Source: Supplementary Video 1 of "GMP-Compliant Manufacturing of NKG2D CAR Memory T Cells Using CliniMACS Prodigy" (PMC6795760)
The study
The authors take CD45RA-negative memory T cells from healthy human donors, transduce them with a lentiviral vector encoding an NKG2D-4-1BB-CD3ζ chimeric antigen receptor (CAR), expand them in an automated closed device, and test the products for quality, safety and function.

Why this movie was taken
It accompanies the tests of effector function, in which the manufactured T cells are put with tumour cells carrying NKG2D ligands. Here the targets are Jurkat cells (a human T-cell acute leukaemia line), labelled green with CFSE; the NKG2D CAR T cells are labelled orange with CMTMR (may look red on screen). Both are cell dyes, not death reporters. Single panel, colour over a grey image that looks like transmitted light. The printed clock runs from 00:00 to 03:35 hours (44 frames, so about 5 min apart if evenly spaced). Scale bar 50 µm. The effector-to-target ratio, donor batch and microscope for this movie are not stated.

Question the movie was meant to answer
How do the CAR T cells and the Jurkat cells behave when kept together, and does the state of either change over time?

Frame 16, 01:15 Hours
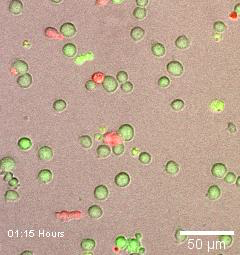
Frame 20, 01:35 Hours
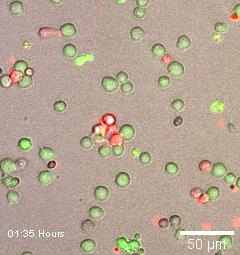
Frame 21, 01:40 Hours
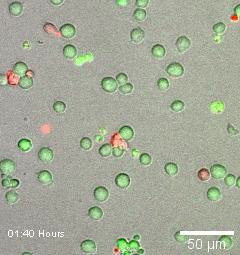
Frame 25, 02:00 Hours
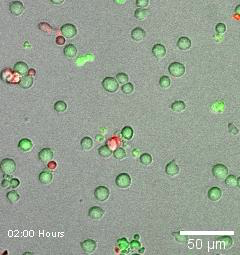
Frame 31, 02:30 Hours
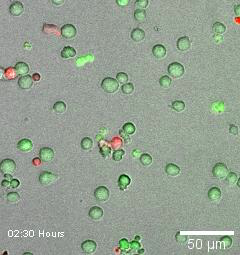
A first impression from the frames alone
The first central target collapses soon after a second effector joins, not during the first hour of contact. CMTMR-labelled cells press on the large central Jurkat cell from 00:45 for about an hour with no visible injury. A crawling T cell is seen near the lone left-hand cell at 01:25 and below the upper central trio at 01:30. More CMTMR cells lie just above the central group at 01:35, and a distinct paler one is against the target by 01:45-01:50. Blebbing begins at 01:50 and the cell is ragged by 01:55. Inference: the crawler may be the paler effector, and death may need summed hits from two T cells. Additive cytotoxicity is described for other cytotoxic T cells, so this would be an example rather than a new principle. The two-lobed mass at 01:25-01:30 and the two cells at 00:45 allow that both effectors were present throughout.

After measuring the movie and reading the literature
Second attacker was probably already there
A leukaemia cell collapses about an hour after CAR T cells first touch it, but two T cells seem to have been there almost from the start, so the movie does not show that a newly arrived second T cell tipped it over.

The tests this claim needs, following each effector through the contact and reading a damage or death signal, cannot be run here: frames are 5 min apart, cells overlap, there is no reporter and no control movie.

What is seen is one target. The large upper Jurkat cell of the central group is touched by an orange-labelled T cell at 00:35 and continuously from 00:45. It stays round for about an hour, blebs at 01:50 and is ragged by 01:55. A paler T cell is distinct against it at 01:45-01:50.

That a second T cell joined shortly beforehand is not supported. The red mass is already two-lobed at 00:45 and 00:50. Its area shows no net gain: 191.5 against 191.0 px, or 227.5 against 231.3 px at a threshold more sensitive to dim cells. A dim lobe is in the mass at 01:25-01:30 while the crawler is elsewhere, and the later pale cell is equally dim. Against this, area is a poor cell count, since one spread crawler measures 207 px; frames 21-23 sit slightly above the earlier mean at the low threshold; labelled cells lie over the group at 01:35; and display scaling changes then. I put both effectors already in place at about 60%, an arrival or swap at about 20%.

Across the field, 8 of 35 tracked intact Jurkat cells broke up: 3 of 7 with long red contact, 1 of 9 with brief contact, 4 of 19 with none in the track. One of those four had been brushed by a crawler visible only in grey. Among long contacts, 3 of 5 targets with several effectors died and 0 of 2 with mainly one. This leans toward the multi-effector idea, but all three deaths are one cluster, and the left cluster's two targets survive about two hours beside several effectors. One cluster against one decides nothing. Deaths without contact also mean that even T-cell causation of the central death is inferred.

The paper uses the video only to illustrate binding and elimination and measures killing in bulk; its four figures and two supplementary figures do not show this experiment. The proposed biology is published: 4-1BB CAR T cells hold long contacts and kill better when several attack one target; additive cytotoxicity is established for other T cells. Single CAR T cells also keep hour-scale contacts, so the delay does not require a second hit. What remains new is only the cell pairing, in one unresolved event.

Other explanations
1) The crawler or an 01:35 cell joined or replaced a resident and delivered the deciding hit (about 20%). For: reachable by speed (about 34 µm in the previous 5 min, then 33 µm away); labelled cells present at 01:35; frames 21-22 could be read as three bodies. Against: no net gain in area; earlier dim lobe.
2) One mobile resident is the competent killer and moves between targets (a variant of the leading reading, about 25% within it). For: at the upper target at 01:40-01:50, between the lower two by 02:05-02:10, which change at 02:15-02:25. Against: the mass touched those targets earlier; identity uncertain after 01:55.
3) Spontaneous, stress or imaging death (about 20%). For: 4 of 19 tracked intact Jurkat cells with no red contact in the track also broke up; one of these four, the lone left cell, was briefly touched by a crawler seen in grey at 01:10. Against: 3 of 3 targets around the central effectors broke up.

Field count (35 tracked cells intact at 00:40, 6 objects excluded as debris or already broken, edge cells not tracked). Broken by 03:35: 8 of 35. Long red contact (at least 20 of 37 frames): 3 of 7. Brief: 1 of 9. None: 4 of 19. Within long contact: several effectors, 3 of 5 (3 of 3 central, 0 of 2 left cluster); mainly one effector, 0 of 2. That last split leans toward the multi-effector idea and against me, but all three deaths are one group, so it is effectively one cluster against one. Single small-cell contact survived from 01:45 to 03:35; the lower top-left cell blebbed 20 min after one or two small cells appeared.

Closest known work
PMC11721525 (opened): nearest. Nanowell time-lapse shows 4-1BB CAR T cells form long synapses, extra effectors improve killing of single targets ("cooperative killing"), and CD4 CAR T cells hold contact longer. Same: 4-1BB-CD3ζ CAR, blood-cancer line. Differs: HER2/CD19 CARs, quantified, controlled effector number. Left as new here: only the NKG2D CAR and Jurkat pairing, in one unresolved event.
PMC8410835 (opened): additive cytotoxicity by several CTL on solid-tumour targets, damage half-life about 57 min; abstract calls B lymphoma killing yes/no. Differs: TCR-specific CTL, calcium reporters.
PMC10837176 (opened): single CD4 and CD8 19-41BB CAR T cells kill NALM6 at 1:1; conjugation 94 ± 6 min, so hour-scale contact needs no second cell. Differs: CD19 CAR.
PMC4288473 (opened): serial and single killing by CAR T cells.
PMC10622787 (opened at keywords): NKG2D CAR memory T cells on Jurkat; no time-lapse in the passages read.
PMC7793284, PMC9166723 (abstract openings only): multiple contacts or cooperation.

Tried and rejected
Dark-pixel tracking shows clear shrinkage (isolated lower cell 75 to about 95; lone left 46 to 94) but drifts upward in untouched cells (43 to 51) and is confounded by neighbours, so onsets were read from enlarged frames. The central target's rise before 01:50 (36 to 69) exceeds that drift and could be early injury, which would count against an abrupt onset; I left it undecided because red cells abut it and display scaling changes. Its falling green area (266 to 177) was rejected for the scaling reason. Two-cluster fits always return two clusters, so were used for brightness only. Red area as a cell counter was rejected (crawler 207 px). Red-contact counts miss cells seen only in grey, such as the 01:10 crawler, and a 12-px radius can include a neighbour's contact. The top-left survivor is pear-shaped at 03:35, so its later fate is unknown.

